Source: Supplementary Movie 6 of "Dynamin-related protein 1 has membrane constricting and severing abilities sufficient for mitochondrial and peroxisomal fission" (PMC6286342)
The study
The authors ask what the GTPases Drp1 and dynamin 2 each contribute to the division of mitochondria and peroxisomes, using knockout cells and purified proteins on artificial membranes.

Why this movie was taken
It belongs to the cell-free part; there are no cells. Lipid tubes (25 mol% cardiolipin, 74% DOPC) were drawn out by buffer flow inside a flow cell and settled on PEG-coated glass, sticking at scattered points. Purified recombinant human Drp1 (total protein 1 µM in these assays) was flowed in together with GTP (1 mM), at 25 °C. Red is p-Texas Red DHPE (1 mol%), a lipid dye that marks the membrane; the protein is not shown. Tubes can be thinner than the resolution limit, so the brightness of such a tube reflects its membrane area and hence its radius. A label marks two "Thick tubes". Single panel, fluorescence microscopy with an EMCCD camera. The printed clock runs from 1 s to 200 s over 200 frames, about 1 s apart. Scale bar 10 µm. The moment the protein reaches the field is not stated.

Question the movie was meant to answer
What, if anything, happens to the membrane tubes when Drp1 and GTP are supplied, when and where, and do all tubes behave alike?

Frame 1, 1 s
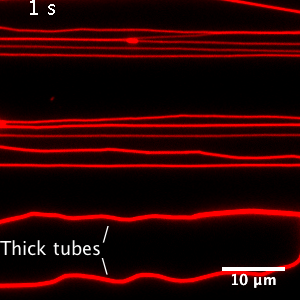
This is a membrane-fission assay stripped to its essentials: fluid lipid tubes stand in for the neck of a dividing mitochondrion, and Drp1 with GTP is the only machinery supplied. Cardiolipin, a negatively charged mitochondrial lipid, gives Drp1 something to bind. From other work, Drp1 assembles into rings and helices around membrane, and GTP hydrolysis drives the coat to constrict and then disassemble. Whether that alone can cut a tube, or only narrow it for another protein such as dynamin 2 to finish, is what is being probed. Tube width matters because a coat must wrap the tube and then squeeze it through a larger change in radius when the tube starts wide.

For now the membranes look undisturbed. The thin tubes run unbroken along the old flow direction, each with nearly even lipid signal along its length, so there are no local constrictions or cuts. Their signals differ from one another, implying a range of starting radii. Kinks probably mark points stuck to the glass, and one swelling, where a faint branch meets a tube, holds extra lipid. The two thick tubes wander in loose curves, suggesting slack membrane under little tension. Drp1 is unlabelled, so either it has not arrived or it has not yet remodelled anything.

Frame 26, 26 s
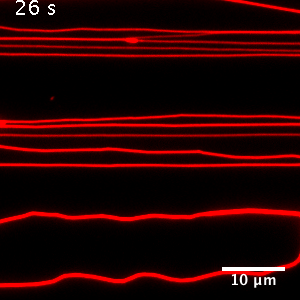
The thin tubes stay intact and essentially unchanged over these 25 seconds, so nothing yet shows Drp1 remodelling them. Every thin tube remains continuous, with no new dim stretch that would mark a local narrowing. The swelling at the branch keeps its size, so lipid is not visibly being squeezed from the tubes into it.

This serves as an internal baseline: the membranes do not bead or break on their own under this illumination, which makes simple instability or light damage a weaker explanation for any later cut. The silence cannot separate Drp1 that has not arrived from Drp1 that is binding or forming coats too short or too weakly constricting to change the lipid signal.

One exception is on the upper thick tube. Part of it starts out wider, and from about 20 s the border of that wider part retreats along the tube, by about 2 µm at 26 s. This is probably the free end of a second membrane lying along the tube, or a step in radius that moves; with the protein unseen, it cannot be credited to Drp1.

The thick tubes hold the same bends throughout, where free, slack membrane should undulate. Their curves are therefore probably fixed by attachments to the glass, and my earlier inference of low tension from shape alone was too strong.

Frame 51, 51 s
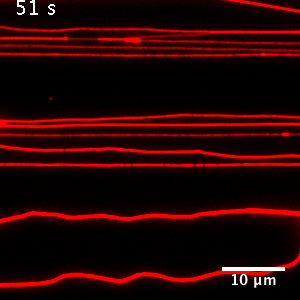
Drp1 is now very probably assembling on the thin tubes and squeezing them at many separate sites. Persistent unevenness appears first on the faintest tubes, at about 28–33 s, then on brighter ones at about 37–43 s, and last on the upper beaded tube and its brightest neighbour at about 47–51 s. Each dim spot marks a stretch with less membrane and so a smaller radius. This order suggests that thinner tubes are constricted, or coated, sooner, although dips are harder to see on bright tubes. The scattered spots fit independent nucleation of short coats.

Displaced lipid seems to pool: a bulge appears on one faint tube by 43 s and enlarges. Between 47 and 48 s the tube beside the branch swelling suddenly loses more than half its signal over about 3 µm, with a bulb at one end, and the dim stretch then widens to almost 5 µm. A thread of steady brightness, similar to the faint branch, still spans it. So abrupt a step is faster than the spots grew elsewhere; it could be a cut in one of two membranes running together, side by side or nested, or extreme thinning of a single tube.

On the upper thick tube the border seen retreating earlier moves on to about 8 µm by 46 s and stops. Behind it at least a fifth of the lipid signal is gone, evenly rather than at local necks, so this looks unlike the constrictions on the thin tubes.

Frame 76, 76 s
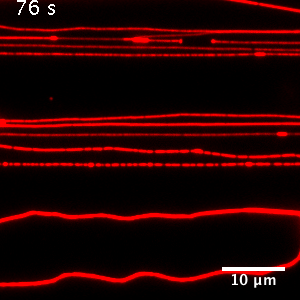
Drp1 with GTP has now apparently cut a tube right through. Between 65 and 66 s the thin tube beyond the branch swelling parts, leaving no visible thread between two bulb-tipped ends. Those ends are already about 2 µm apart in the first second and 3.5 µm by 68 s, hold until 72 s, then reach about 5 µm as the end nearer the swelling slips back. This suggests that stored tension pulled the ends apart until attachments to the glass caught them. A faint tube beneath it parts at about 75 s, opening only about half a micrometre. With no other protein supplied, Drp1 is the likely cutter, though tension may have helped.

Elsewhere constriction outpaces fission. The lowest thin tube becomes closely beaded and its wavy neighbour follows from about 59 s, without recoil, so their necks are probably still connected. Enlarging bulges fit lipid displaced from constricted stretches. The dim stretch beside the swelling extends to roughly 10 µm while its thread neither dims nor breaks, as expected of a companion membrane being uncovered or of a tube held at one fixed narrow radius.

The thick tubes show no local necks, consistent with a radius limit on Drp1 constriction, though poor binding or slower coat assembly there remains possible. Their signal saturates the display, so only deep constrictions like those on the lowest tube are excluded; shallow ones would be hidden.

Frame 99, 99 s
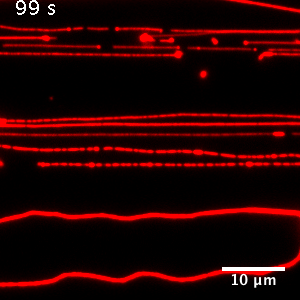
Drp1-driven constriction is now giving way to widespread fission, tens of seconds after the necks formed. At 77 s the first tube to part is cut again, stranding one bulb on the glass, and a faint neighbour also breaks. At 78 s the faint, even tube of the central group is cut beside its bulge, so one of the least visibly beaded tubes is among the first to fail. The uppermost thin tube follows at 87 s and is in several pieces by 99 s. The thread spanning the long dim stretch parts between 84 and 85 s, and its remnant retracts into the branch swelling by 92 s.

The lowest beaded tube parts between 87 and 88 s and another beaded tube by 95 s. The latter's end then recoils several micrometres, gathering lipid into a bulb. Such recoil only now supports the view that the beads were still connected by necks. Short gaps elsewhere probably reflect nearby glass attachments.

Cutting many constricted tubes at different times fits independent coats failing or completing fission stochastically, probably through GTP hydrolysis, with tension assisting. One brighter thin tube shows only faint dips, and both thick tubes remain whole and without visible necks, which fits a link with starting radius.

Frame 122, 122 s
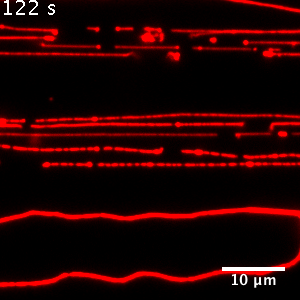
Drp1-driven fission has now reached the brighter, presumably wider thin tube. It keeps a nearly even lipid signal with shallow dips through 115 s, though its signal saturates and may hide deeper ones, yet it is cut near one end at 116 s and far along at 117 s, where a gap of about 4 µm opens. Dense beading is therefore apparently not required before a cut. As the piece between the cuts gains a bulb and clearer constrictions, lipid probably redistributes along it.

Its neighbours also fail one by one: the faint, even tube on the other side of its bulge at 101 s and again at 110 s, the upper beaded tube near one end at 111 s, the wavy beaded tube at 115 s, and a previously severed upper tube at 122 s, leaving its old bulb stranded. The branch parts from its swelling at 110 s and springs back about 5 µm onto the upper tube within a second, so it was under tension. The new ends near the cuts shift and curl before settling, as expected for unattached stretches held back by adhesions to the glass. The lowest tube's remaining length stays beaded, so constriction still outlasts fission there.

Both thick tubes remain whole. The brighter tube was delayed rather than resistant, so it cannot support a strict radius limit, and the thick tubes could yet be slower too.

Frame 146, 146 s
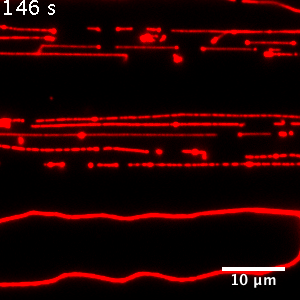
Drp1-driven fission now divides the densely beaded lowest tube into several pieces, so its long-lived constrictions were a slow stage before scission rather than a stable end state. It is cut at 127 s and again at 132 s, where a gap of almost 4 µm opens and the new ends curl and round into bulbs. The wavy tube loses its terminal bulb at about 139 s. Its neighbouring fragment shortens by about 5 µm at 141 s and its end flails out of focus, so it was cut near an existing gap or released by the glass.

The brighter tube loses further pieces at 133 s and about 140 s, and the tube at the field's upper edge is cut at about 123 s. The upper beaded and faint, even tubes keep long uncut stretches, so timing still varies from site to site.

Cut membrane can also make new contacts: at 139 s the end left by the retracted branch swings off the upper tube onto the stranded bulb, and a strand then joins them. Whether they fused or merely touch is unresolved. Free fragments drift past, and the bulb newly seen on the faint, even tube is probably one that landed, as it appears abruptly without local thinning.

Both thick tubes stay uncut over 100 s after constriction began, making a lag of seconds an unlikely explanation. On the upper one the paused border creeps on again from about 125 s, without local necks.

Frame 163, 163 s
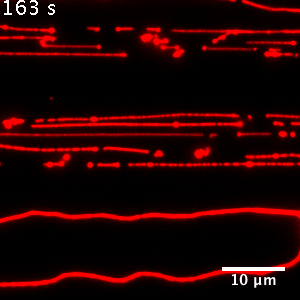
Drp1 is now cutting into the long stretches that remained of two thin tubes already shortened by earlier cuts. The upper beaded tube parts between 150 and 151 s near the gap in its brighter neighbour, and about 30 µm away at nearly the same moment. By 155 s a short piece wavers in a gap that widens to about 4.5 µm, so it has probably been severed on both sides while still tethered to the glass. The faint, even tube loses a piece of about 1 µm near its existing end between 158 and 159 s, without deep beading beforehand.

Earlier fragments mostly collapse. One upper piece shortens by about 7 µm by 147 s, and a wavy-tube remnant rounds into a blob between 152 and 157 s. Loss of a glass attachment could explain both, so not every shortening is a new cut. The bulb on the faint tube is gone by 151 s and leaves the tube intact, which supports a transiently attached fragment.

Both thick tubes remain whole. A slight notch may be appearing in the upper one, where signal has been lower by less than a tenth since about 150 s; if it deepens, it would argue against complete resistance to constriction.

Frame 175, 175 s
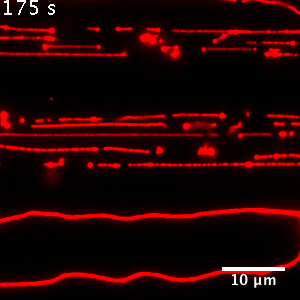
Drp1-driven fission now breaks up the two longest pieces left in the central group. The upper beaded piece is cut mid-length between 168 and 169 s, leaving a gap of just over 1 µm, then again closer to its other end by 170 s. The long middle piece of its brighter neighbour stays whole until 172 s, parts at an already dim site by 173 s, and by 175 s has a second cut several micrometres away. The piece between these cuts then blurs out of focus between two bulb-tipped ends, so it is probably flexing above the glass while still tethered. A first cut redistributes tension and lipid, which may trigger the second within a second or two, but independent coats finishing by chance could look the same.

A short upper tube is also cut by about 167 s. The lowest tube keeps its remaining beads, and the faint, even tube does not shorten further.

Both thick tubes remain whole. The possible notch in the upper one stays shallow, still less than a tenth below its surroundings and no deeper than before. On a signal this close to saturation it is too weak to count as evidence of constriction.

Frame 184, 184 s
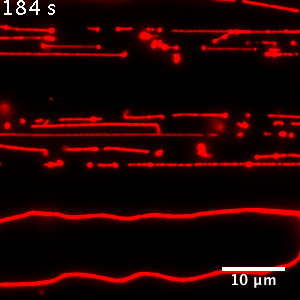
Drp1-driven fission continues, and cut pieces now shorten wherever the glass fails to hold both ends. The left part of the wavy beaded tube is cut by 178 s, and its ends curl back to leave a gap of about 2.5 µm. Farther along the faint, even tube, a separate piece about 5 µm long collapses by 177 s toward its bulb, leaving a short stub at the other end, so it was probably severed beside the stub. One upper tube also loses its middle, isolating a bulb.

The flexing piece of the brighter tube gathers within about 3 s into a compact blob at its far attachment, probably because the near one let go. By 184 s it has blurred, as if lifting off the glass. The stump left behind swings its free end to both sides without shortening much, suggesting a flexible end beyond its last adhesion.

Both thick tubes stay smooth and whole beside all this cutting, which keeps starting radius the leading explanation, though unequal Drp1 binding cannot be excluded.

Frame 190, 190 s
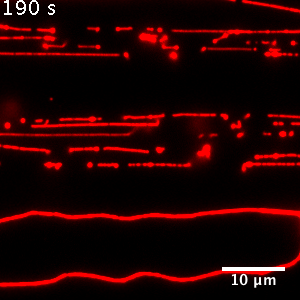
Drp1-driven fission is still productive about 150 s after constriction began, and it now cuts long-standing stretches and the necks beside terminal bulbs. The faint, even tube parts next to its short stub between 186 and 187 s. About 11 µm of it then swings out of focus, anchored only at its far end, so adhesions along this stretch were probably few. The lowest beaded tube, which held its many constrictions for over two minutes, breaks between 189 and 190 s, leaving a gap of about 8 µm. That could be fast recoil from one cut or loss of a piece between two.

Around 188 s, two tubes lose their terminal bulbs, one in each group, with gaps of about 1 µm and little recoil. High tension may therefore not be needed at these sites. Two more upper pieces are cut by 190 s.

Both thick tubes remain smooth and whole, still favouring a radius limit.

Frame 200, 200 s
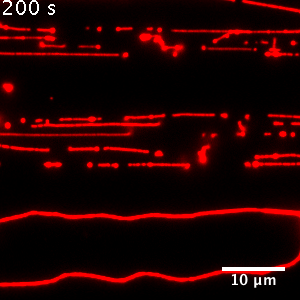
Drp1-driven fission has slowed but not stopped in these last seconds, with the cuts now trimming fragments. Between about 196 and 197 s the freshly cut end of the lowest tube loses its bulb, leaving a gap of under 1 µm with little recoil. A short upper piece is also reduced to a dot and a bulb by 193 s, either by a cut or by collapse of its middle. Otherwise fragments mostly flex. The blob made from the brighter tube fades out of focus by 193 s; a blurred body passes the same area at 196–198 s and may be the same one, so it has probably left the glass or hangs by a long tether. The neighbouring remnant of the wavy tube keeps changing shape without leaving, so it is probably still tethered.

Both thick tubes end whole, about 170 s after constriction began nearby, and neither has a deep local neck. Shallow ones would be hidden by saturation, and the retreating border on the upper tube has advanced about 3 µm since 122 s. Drp1 with GTP therefore appears able to constrict and cut thin tubes without dynamin 2, while failing to cut wide ones, probably because the coat cannot squeeze through so large a change in radius. Because the protein is unlabelled, weak binding there remains possible; this movie alone also cannot show that GTP hydrolysis is required.

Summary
Drp1 probably assembles as many independent coats on cardiolipin-containing tubes, squeezes them locally, and eventually cuts them. GTP hydrolysis, known from related work to drive Drp1 coats to a radius of about 5 nm before scission [PMC11920102], probably powers this, helped by tube tension. The tubes stay even until dim, lipid-poor spots appear, at about 28–33 s on the faintest tubes and 47–51 s on the last. Displaced lipid apparently pools in bulges. Between 47 and 48 s one tube abruptly loses over half its signal along 3 µm, later 10 µm, leaving a steady thread: either extreme thinning, or a cut in one of two membranes running together. The first complete cut comes between 65 and 66 s. Fission then spreads from 75 to 99 s, reaching the faint, even tube at 78 s and the lowest, densely beaded tube at 88 s, then the upper beaded tube at 111 s and the brighter one at 116–117 s. Cut ends recoil, curl or collapse until glass attachments hold them. Trimming continues to about 197 s. The two thick tubes remain whole to 200 s.

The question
Thin tubes are constricted from about 28 s and cut through from 65–66 s onward, at scattered sites and unequal times. Thick tubes in the same field are never cut and show no deep local necks, although their signal saturates, so shallow narrowing would be missed. The frames at 1, 76, 146 and 200 s show intact tubes, constriction with early cuts, widespread fission and the spared thick tubes. The movie answers clearly what happens, when and where, and that tubes differ. It answers why only partly: large starting radius is the leading explanation, but unseen Drp1 might bind those tubes poorly, as it is reported to prefer curved tubes over flat bilayers [PMC11920102]. No dynamin 2 was listed, so Drp1 appears sufficient here, but this movie has no controls without GTP or protein, and another group saw no fission by wild-type Drp1 alone on its own nanotubes [PMC10761769].

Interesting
Constriction and scission are separated by widely varying waits, from tens of seconds to over two minutes, longer than the roughly 14 s reported when GTP is added to ready-made coats on similar tubes [PMC11920102]. Coat growth or a chance step may set the wait. I am confident of the delay, not its cause. Labelled Drp1, imaged with the lipid over a range of GTP concentrations, could relate coat length and disassembly to each cut.

The upper thick tube is not wholly unchanged. A sharp border retreats along it by about 8 µm between about 20 and 46 s, pauses, and creeps about 3 µm farther after 125 s, leaving at least a fifth less lipid signal behind it. A second membrane sliding along the tube is my tentative reading, since no necks form. It begins before visible constriction, so the same movie without protein, at lower exposure, would test whether Drp1 is involved.

Some beaded stretches look smoother later, most clearly a wavy-tube piece cut at both ends, which loses its beads between 122 and 146 s. Coats may have disassembled, or spread evenly; lower tension might contribute. I am moderately sure of the smoothing, because bright signal hides shallow beads. Labelled Drp1 and calibrated tube radii would separate these.

Beading does not predict when a tube fails: the faint, even tube is cut as early as 78 s, yet a long stretch of it lasts to 187 s, and the brighter tube is cut with few visible necks. Local nucleation, tension or attachments might matter beyond radius; this is tentative. Tubes held at set radius and tension with optical tweezers would test it.

